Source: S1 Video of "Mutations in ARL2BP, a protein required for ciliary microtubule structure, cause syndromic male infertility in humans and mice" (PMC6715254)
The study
The authors examine what ARL2BP, a protein previously linked to retinal disease and found at the photoreceptor connecting cilium, does in sperm and other ciliated cells. They use patients with ARL2BP mutations and an Arl2bp knockout mouse, and look at sperm, testis, trachea, brain, body laterality and cultured fibroblasts.

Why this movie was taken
It is the wild-type control of a pair of live-imaging movies of mouse sperm; the other movie of the pair shows Arl2bp knockout sperm. Here the sperm are from a wild-type mouse, with no treatment mentioned. It is a single greyscale panel that looks like transmitted light; no fluorescent marker is mentioned, so grey level does not report a particular protein. The file has 149 frames of 696 by 520 pixels. Frame interval, total duration, magnification and scale are not given, and no clock or scale bar is seen in the first and last frames. The paper does not state how sperm were prepared for this movie.

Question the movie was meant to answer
What is the motility of live wild-type mouse sperm, as a reference for comparison with knockout sperm?

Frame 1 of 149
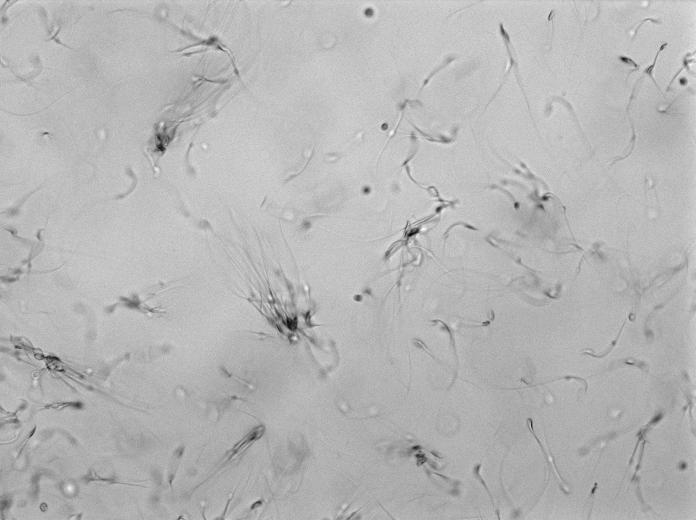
Wild-type mouse sperm are suspended at many depths in fluid, some singly and others gathered into clumps. Each carries its condensed nucleus in a small head, hooked in mouse, and drives it with one long flagellum. In mammalian sperm generally, dynein motors slide the doublet microtubules of a 9+2 axoneme, and restraints on that sliding turn it into bends that travel toward the tail tip. Mitochondria wrap the midpiece, while glycolytic enzymes on the fibrous sheath supply much of the ATP further along.

Here many cells show a compact head with a long, thin tail, so these sperm have built extended flagella. Several tails are curved, which fits beating, but a still cannot separate an active bend from a passive one. In the densest clump, dark heads crowd together while tails fan outward, suggesting head-to-head agglutination, common in mouse sperm in vitro. Those tails could still beat, but the shared anchor would limit progress, so free cells should best reveal swimming.

The recording tests whether these flagella beat and move cells forward, setting the reference for sperm lacking ARL2BP, a protein found at the base of another modified cilium, the photoreceptor's. Motility itself cannot yet be judged.

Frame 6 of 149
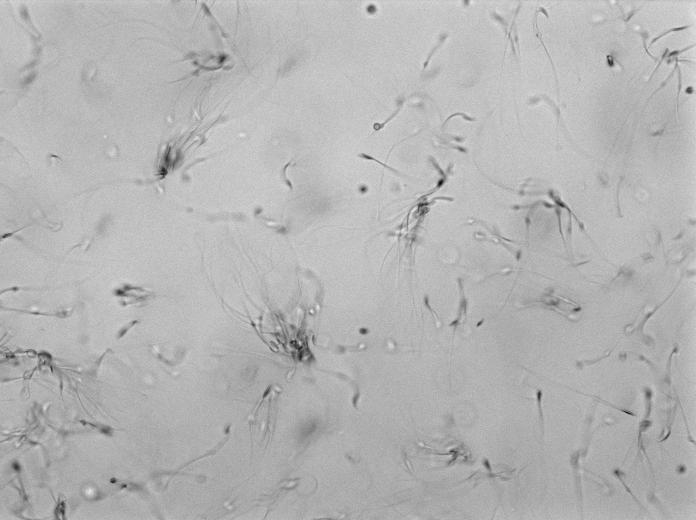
The wild-type flagella are beating, and many free sperm are swimming: single cells change position and shape so much between consecutive frames that most cannot be followed with confidence. Several small round bodies stay nearly in place throughout, so bulk flow cannot explain this movement. One beside the central clump instead slides about as far as the clump does and in the same direction, probably carried by fluid that the clump's flagella set moving.

The agglutinated sperm beat too. In the large central clump, the heads stay packed together while the tails go from a fairly straight sheaf to a wider, looped fan, and the whole clump creeps forward with its heads leading. The small clump to its left repeatedly turns and rearranges, yet gains little ground. A shared anchor therefore limits progress without abolishing it: members probably push in partly competing directions, and what is left over sets the net travel. Beside the central clump, a blurred sperm alternates between straight and strongly curved while barely advancing, as expected if its dyneins are still powering bends.

These flagella therefore generate force, but frames this widely spaced relative to the beat reveal neither its frequency nor the direction of bend travel.

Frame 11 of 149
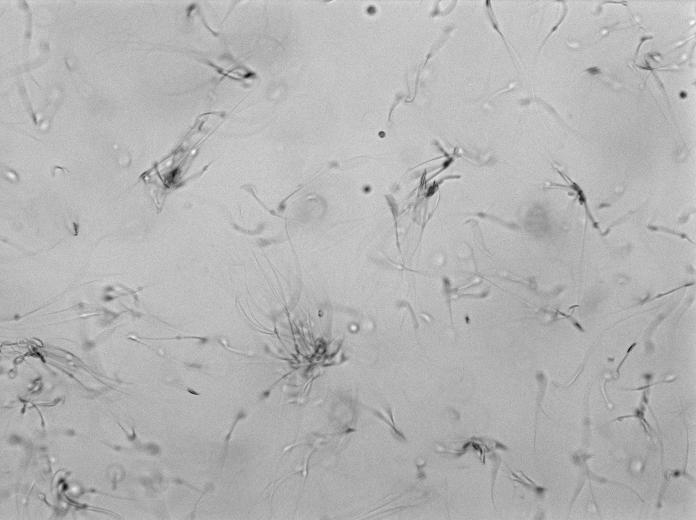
The wild-type flagella keep beating throughout this interval, with no sign that motility is fading. Most free sperm still move too far between frames to follow reliably, so this remains evidence of vigorous swimming rather than a measured speed.

The clumps show how attachment alters the result of that beating. Near the upper left, a small group advances steadily, heads leading and tails trailing; its flagella are probably aligned enough for their thrusts to add up. This refines the earlier notes: a shared attachment slows sperm most when they push in conflicting directions. The large central clump repeatedly reshapes its fan of tails while creeping onward, heads first, and the small clump to its left keeps turning.

A small group swims up from below, heads leading and tails trailing, until its heads reach the underside of the central clump's heads. The two now face each other, so their thrusts should partly oppose; whether they have stuck or only collided is unproven. Nearby, the small round body shifts slightly toward the clump and changes focus, consistent with fluid stirred by the tails.

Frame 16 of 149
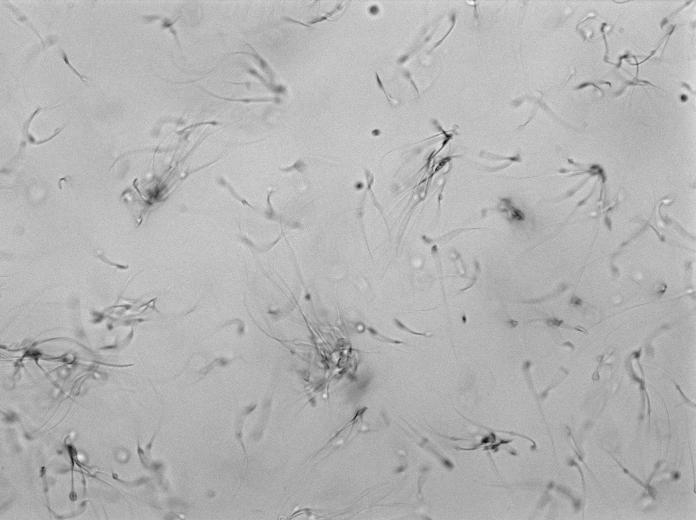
The attached sperm are turning their beating into slow net travel, while free cells still change position too much between frames to be tracked. The large central clump creeps steadily rightward, heads in front and tails trailing. The nearby free round bodies barely move or slip slightly the other way, which argues against bulk flow. Probably enough of its flagella share an orientation to leave a small net thrust.

The upper-left group keeps advancing heads first, even as its tails splay into separate prongs, so tight tail bundling is not needed. The starlike group at right shifts only a little, as expected when thrusts partly cancel.

Between these groups, a blurred mass sharpens into a dark, irregular aggregate, blurs and sharpens again, so it is changing depth or turning; nearby tails may be moving it. Nothing here suggests declining motility.

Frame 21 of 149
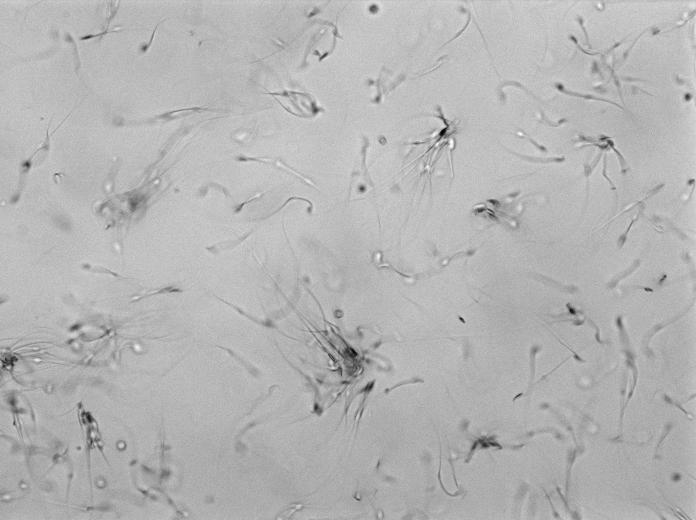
Several agglutinated groups are now swimming as units, each heads first and in its own direction. The clump at the left edge advances left while its tails gather from a wide tangle into a trailing sheaf, and the smaller group beside it also heads left. The clump above them creeps down and left, losing focus as it changes depth or turns. The upper-left group continues rightward, even as its tails bow into a loop, and the starlike group moves upward. With nearby free round bodies almost still, such divergent paths are hard to explain by bulk flow; each group's unbalanced flagellar thrust probably sets its course.

The starlike group therefore has more net thrust than I suggested. The "irregular aggregate" now resolves into what looks like a small sperm cluster, with several heads and short visible tails; its steady leftward drift is probably at least partly self-driven.

Free sperm still change position too much to track, and wild-type motility shows no decline.

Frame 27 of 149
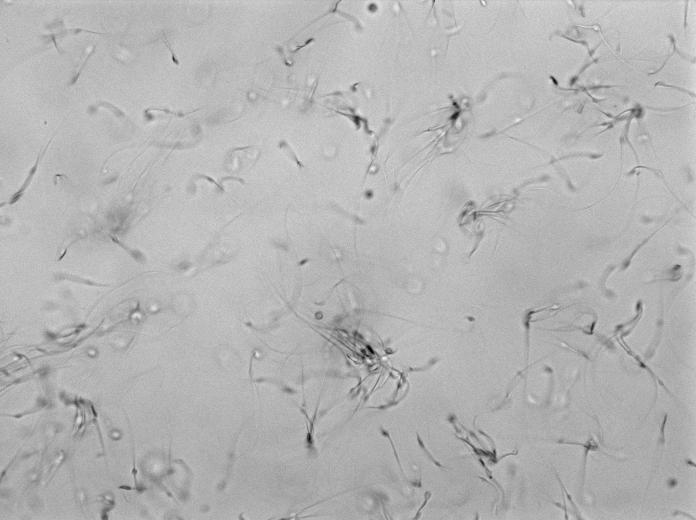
The wild-type sperm are still swimming strongly, and the heads-first travel of the groups now holds over a longer stretch. The starlike and upper-left groups keep gaining ground, and the left-edge clump carries its heads out of view, trailing a long sheaf of tails. The small cluster above and right of the central clump now draws a distinct sheaf behind its left-moving heads, strengthening my view that flagella, not drift, propel it.

The central clump continues creeping right, while the round body beside its tails slips unevenly left, as expected if the flagella push fluid backward. Below it, a small heads-down subgroup moves away, tails trailing; its own thrust may be overcoming adhesion, though it may only have been passing.

By contrast, a tiny dark body to the right, with no visible flagellum, alternates between narrow and rounded profiles while hardly travelling. It is probably tumbling passively, perhaps a detached head or debris. Free cells remain too fast to track.

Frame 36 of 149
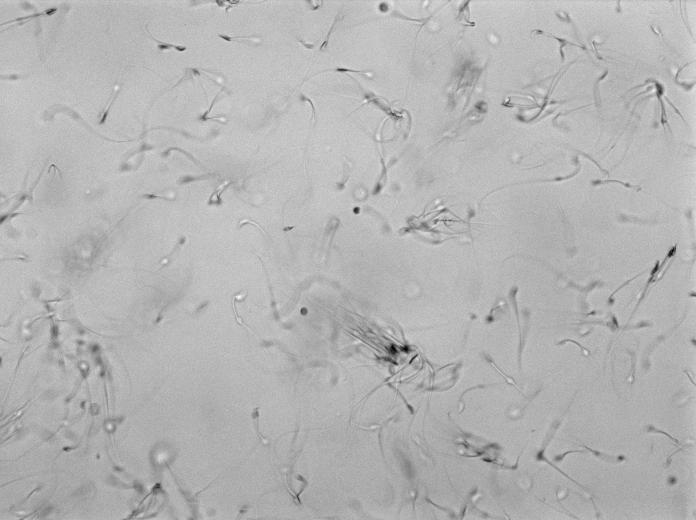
The wild-type groups keep swimming because their uneven, opposing thrusts do not fully cancel. The central clump moves its heads further right, mostly trailing an upper-left sheaf of tails, but other flagella loop ahead of the heads. My "heads in front, tails trailing" was therefore too simple: the larger rear sheaf probably outpulls a minority pointing the other way, making progress slow.

The cluster above and right of it continues left although its tails collapse into a tangled basket and then partly realign, so a neat sheaf is not essential. By contrast, the lower-right cluster mainly rearranges in place. The heads-down subgroup has drawn farther below the central clump, though whether it was ever attached remains unclear.

The tiny tail-less body stays near its place, while the round body behind the central clump moves to and fro with a net leftward slip, fitting local stirring rather than bulk flow. Motility still shows no obvious decline.

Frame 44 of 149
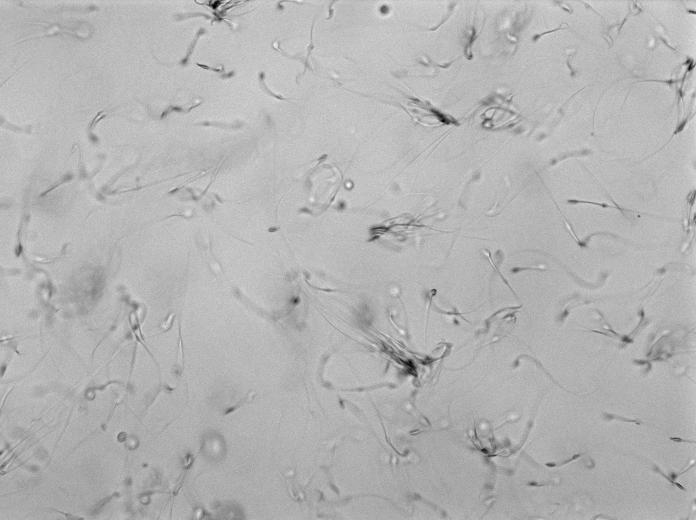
The wild-type groups are still swimming on their own thrust, but now against a slight local drift. Two free round bodies, the tail-less body and another round body near the centre all slip left together, while one at the top edge stays put. My earlier dismissal of flow was therefore too firm. The left-swimming cluster above the central clump covers roughly twice that distance as its tangled tails gather into a trailing sheaf, so drift explains only part of its travel. The central clump's heads creep right and downward against the drift, which only active flagella would explain.

Farther up, a group swims rightward, heads leading, and nearly closes the gap to a neighbour whose tails fold from an open spread into a basket while it hardly moves. Such meetings could enlarge clumps, though no joining is seen. The lower-right cluster still rearranges in place, and free sperm remain untrackable. Beating shows no decline.

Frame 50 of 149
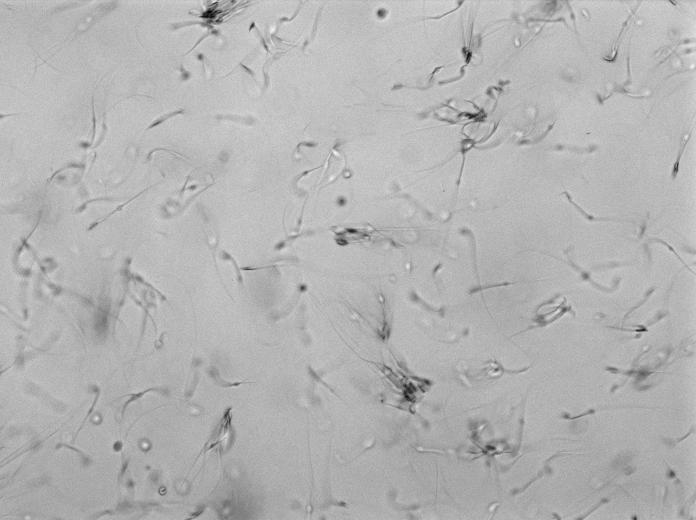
The wild-type groups keep converting beating into heads-first travel, and this interval separates that from drift. The left-swimming cluster above the central clump gains as much ground as before, although nearby free round bodies no longer slip left but shift slightly upward. The drift I noted was therefore brief and local, probably stirring, and this group's own flagella supply most of its thrust. The central clump's heads move downward, opposite to those bodies.

Just above the clump, a blurred mass resolves into several sperm with heads down and tails fanned behind, nearing the clump's trailing tails. At lower left, another group travels upward, gathering looped tails into a sheaf behind its heads.

The two upper groups have now met, and their tails overlap over several frames. Collision followed by head or tail adhesion could build larger clumps, but they may only be crossing at different depths. The lower-right cluster still reshapes in place, probably with balanced thrusts. Motility shows no obvious decline.

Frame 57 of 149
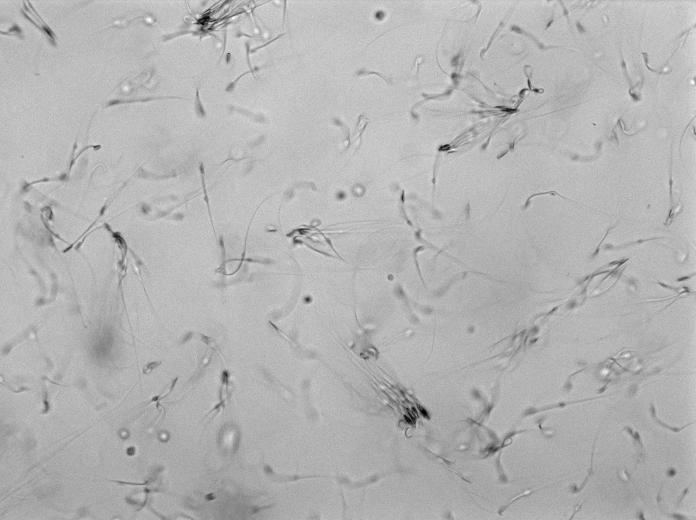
The wild-type groups turn beating into travel most clearly here as their tails line up. Two clusters right of the central clump begin as looped baskets, then draw out into sheaves and swim up and rightward, heads leading, ending almost in file. Alignment does not prove cause, but it probably lets more of their thrust add up. The central clump likewise gathers its splayed tails into a straighter bundle as its heads move down.

The small group above it follows its trailing tails without clearly joining. The two upper groups look less like a simple merger: heads now emerge from their tangle toward opposite sides, right and down-left, while tails still overlap. Whether those tails are stuck or merely crossing is unresolved.

Round bodies at lower left slip right while one at the top stays nearly still, so drift remains local. The left-swimming cluster keeps its course, and motility shows no obvious decline.

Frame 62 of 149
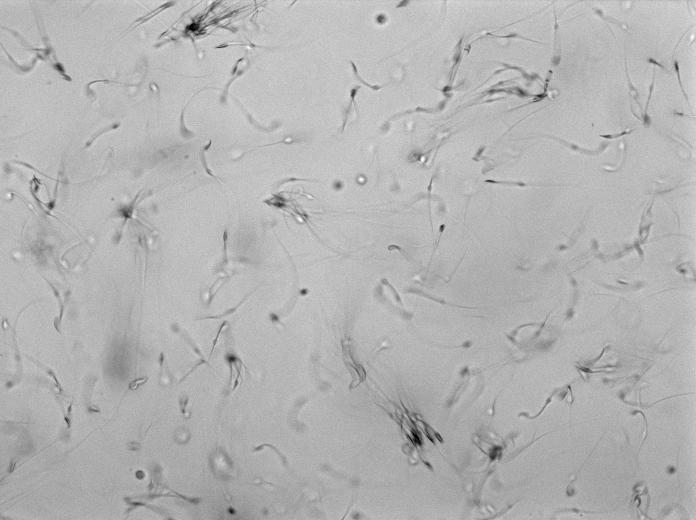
The wild-type sperm in clumps are still beating, and neighbouring flagella in one group now appear to bend together. The small group behind the central clump passes through a sheaf, a hook and a narrow loop before its tails lie as roughly parallel S-curves. Close packing probably couples them mechanically or through the fluid, but frames this sparse cannot prove lasting synchrony. The group moves downward, heads first, while the central clump also advances down and right, so they do not clearly join.

The trailing cluster of the pair swimming in file loops back into a basket and gains little ground, fitting my idea that alignment helps thrust add up. Yet the lower-left group moves upward even through a basket stage, so alignment is not essential.

In the upper tangle, the heads pointing down-left draw away, favouring crossing or temporary contact over lasting fusion. Round bodies move up near the centre but down at lower left, consistent with local stirring. Motility shows no obvious decline.

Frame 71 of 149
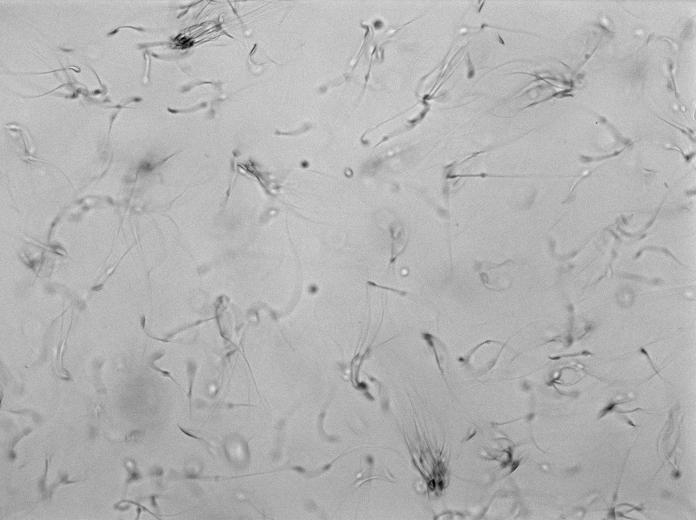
The wild-type groups keep swimming on separate courses, and the two that met at the top have now pulled apart. One keeps its heads to the right; the other, whose heads pointed down-left, draws away leftward and blurs out of focus, leaving their tails clear of each other. This strengthens the case for crossing or weak, temporary adhesion. A third group, heads also down-left, creeps into the space between them without clearly joining either.

The central clump draws its tails into a nearly straight trailing sheaf and swims further down, outpacing the group behind it, so those two also do not merge. The trailing cluster of the file opens from a basket into a sheaf and moves right, then stalls while still trailing it. The basket is therefore a reversible phase, and alignment alone does not guarantee progress.

At left, the starlike group rises out of focus while a deeper blurred mass sinks, which one shared drift cannot explain. The left-swimming cluster veers upward; a nearby round body shifts the same way but less, so local flow may contribute. Motility shows no obvious decline.

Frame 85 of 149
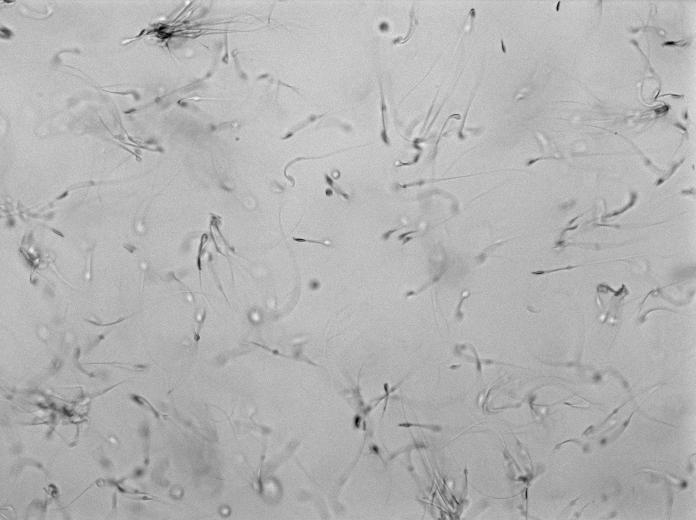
The wild-type flagella are still beating, and the groups' gait is now clearly stop-and-go. The right-swimming upper group barely advances at first, surges as its tails stretch out, stalls when they fold into a basket, then pulls away heads first as they extend again. A cluster at lower right likewise unfolds from a basket and swims left. Such repeated pairing supports alignment as an aid to thrust.

Yet the upward-moving group at left roughly doubles its pace while its tails are still looped, so bundle shape alone does not set speed; the number of flagella beating strongly in the same direction probably matters too.

The central clump's heads leave view downward as its sheaf becomes tangled, while its follower slows and its heads spread apart, possibly loosening. A large clump enters from the left. The left-swimming cluster keeps going but blurs, probably by changing depth. Of two round bodies above the centre, one is carried down and right while the other drifts left at nearly the same height, so they converge, and a third just below stays put, consistent with local stirring. At the end a single sperm threads between the pair. Motility shows no obvious decline.

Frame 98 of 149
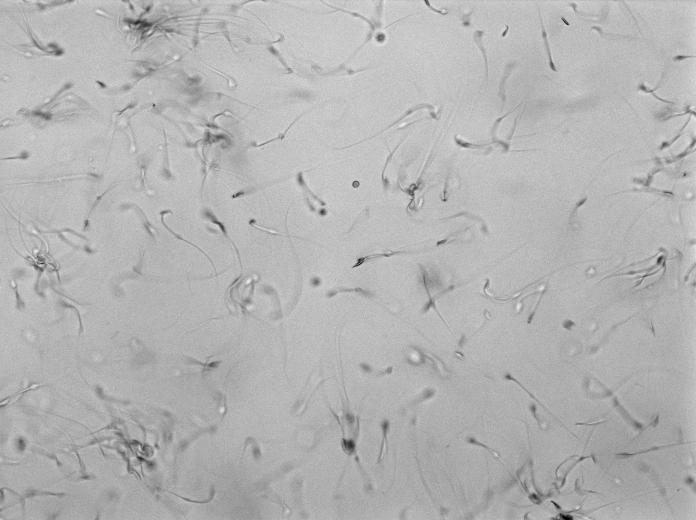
The wild-type sperm groups are still swimming, and one shows that a neat sheaf is no guarantee of speed. The upward-moving group at left climbs fastest early, while its looped tails are drawing out, but loses about half its pace once they lie in a long, narrow sheaf and before they tangle. The heads of the right-swimming group beside it reach its own heads at just that point, so contact or crowding is the likelier brake; whether they stick is unresolved.

The large clump at lower left advances steadily right and slightly down, heads first, despite splayed tails, so a broad, biased fan can also pull a heavy load. By contrast, the left-edge clump, with tails radiating around its heads, reshapes almost in place, as opposing thrusts would predict. The top clump creeps left while a nearby round body barely shifts and one near the centre stays put, arguing against shared flow.

The central clump's follower regathers its heads and trails its tails again, so my suggestion that it was loosening is not supported. Motility shows no obvious decline.

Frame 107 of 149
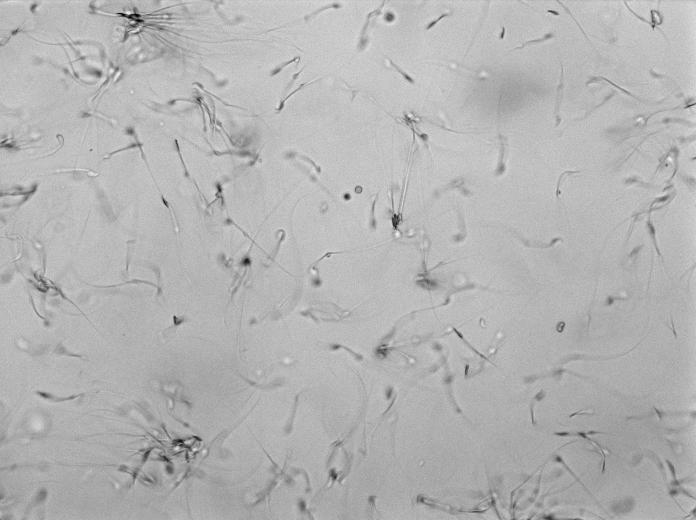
The wild-type groups are still swimming heads first, but this interval also shows that not every sperm takes part. One sperm at left holds its place with its tail extended and little bent, while neighbours change position around it. It is probably inactive or beating only weakly, though it could be stuck; some non-motile cells are usual in normal sperm samples. Beside the central round body, a blurred, curved, sperm-like form also lies exactly where it has been since the first frames, so it is probably a cell stuck to the glass, if not dirt in the light path.

The central clump's former follower ties motion to tail shape again, though loosely: its heads step forward as the tails straighten, slip back as they hook, and nearly stall while the tails fold into a loop, but they regain pace before that loop opens. The large lower-left clump moves steadily right, its tangle settling into a trailing fan. A group near the upper centre descends as its tails narrow into a sheaf, while a small group swims left to meet those tails and slows there, so contact may impede it; attachment is unproven.

A small dark round body is carried up and right while another just below hardly moves, consistent with local stirring. Motility shows no overall decline.

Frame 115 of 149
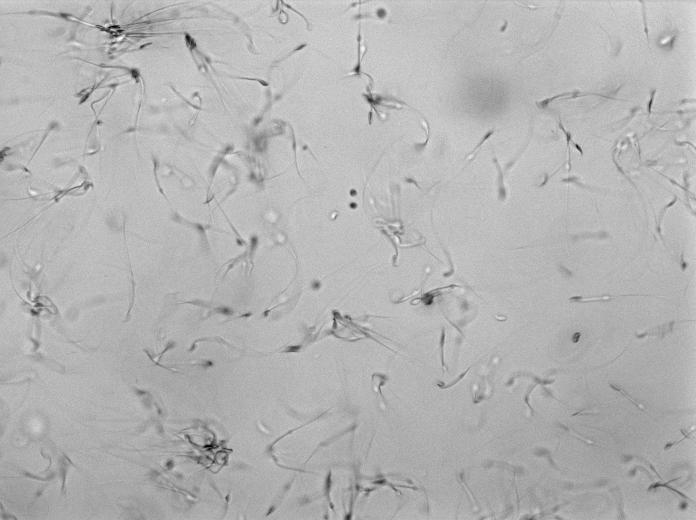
The wild-type flagella are still beating, but the clearest result here is that contact need not become attachment. The small group that met the descending group's tails near the upper centre stays beside them briefly, then moves left and upward, while the descending group keeps its heads almost where they were. If contact slowed it earlier, any adhesion was weak or temporary.

The descending group nearly stalls although its tails remain in a sheaf for most of the interval, before splaying. Shorter loops beside and ahead of the heads suggest that a few flagella oppose the rest, so alignment again does not guarantee progress. Below it, a group moves little at first, then swims left faster with most tails behind its heads.

The large lower-left clump still gains ground rightward, even as its fan collapses into loops. Two free round bodies near the centre stay about equally far apart but pivot from side by side to one above the other, consistent with local stirring. Motility shows no overall decline.

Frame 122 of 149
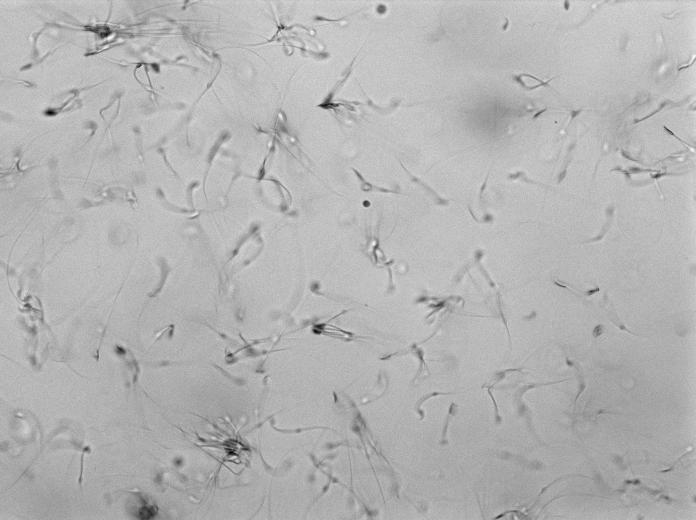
The wild-type groups are still swimming, and some now separate because their members make unequal progress. Near the middle, a few sperm pull away leftward from a clump just behind them. The clump follows more slowly, even as its looped tails close into a narrow sheaf, so the leaders' own flagella probably carry them and any adhesion between the two is weak. The clump behind it reshapes in place. Near the upper-left clump, two sets of heads whose tails seemed joined move apart in opposite directions, which could be splitting or simply crossing.

The large lower-left clump keeps moving right as its loops extend into a sheaf and then spread around the heads. A round body beside its tails shifts the same way but less, probably entrained.

Of the two central round bodies, one stays sharp while the other turns pale, suggesting it changes depth; they are therefore probably independent particles. A dark mass also comes into view at the lower edge. Motility shows no overall decline.

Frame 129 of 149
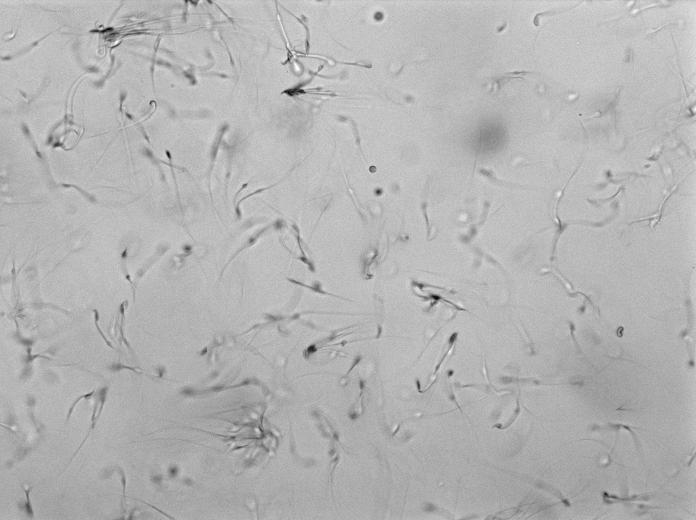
The wild-type groups are still swimming, and one now shows the fluid its flagella probably push. Below the two central round bodies, a small heads-down group creeps downward early on, then holds station, its tails pointing up at them. Meanwhile both bodies rise, by unequal amounts, as backward-driven fluid would carry them, whereas a deep, blurred mass to the right sinks. The paler body becomes sharp again and its partner blurs, supporting separate depths. A sperm extends head-down from this group for several frames but is later absent, perhaps released from a weak tether.

Near the upper centre, another group swims steadily left as its splayed tails gather into a sheaf, while the clump above moves down to nearly meet it. The large lower-left clump edges right and slightly up, its radiating tails finally streaming behind. The middle clump stops gaining ground leftward and shifts downward, and its neighbour still reshapes in place. Motility shows no overall decline.

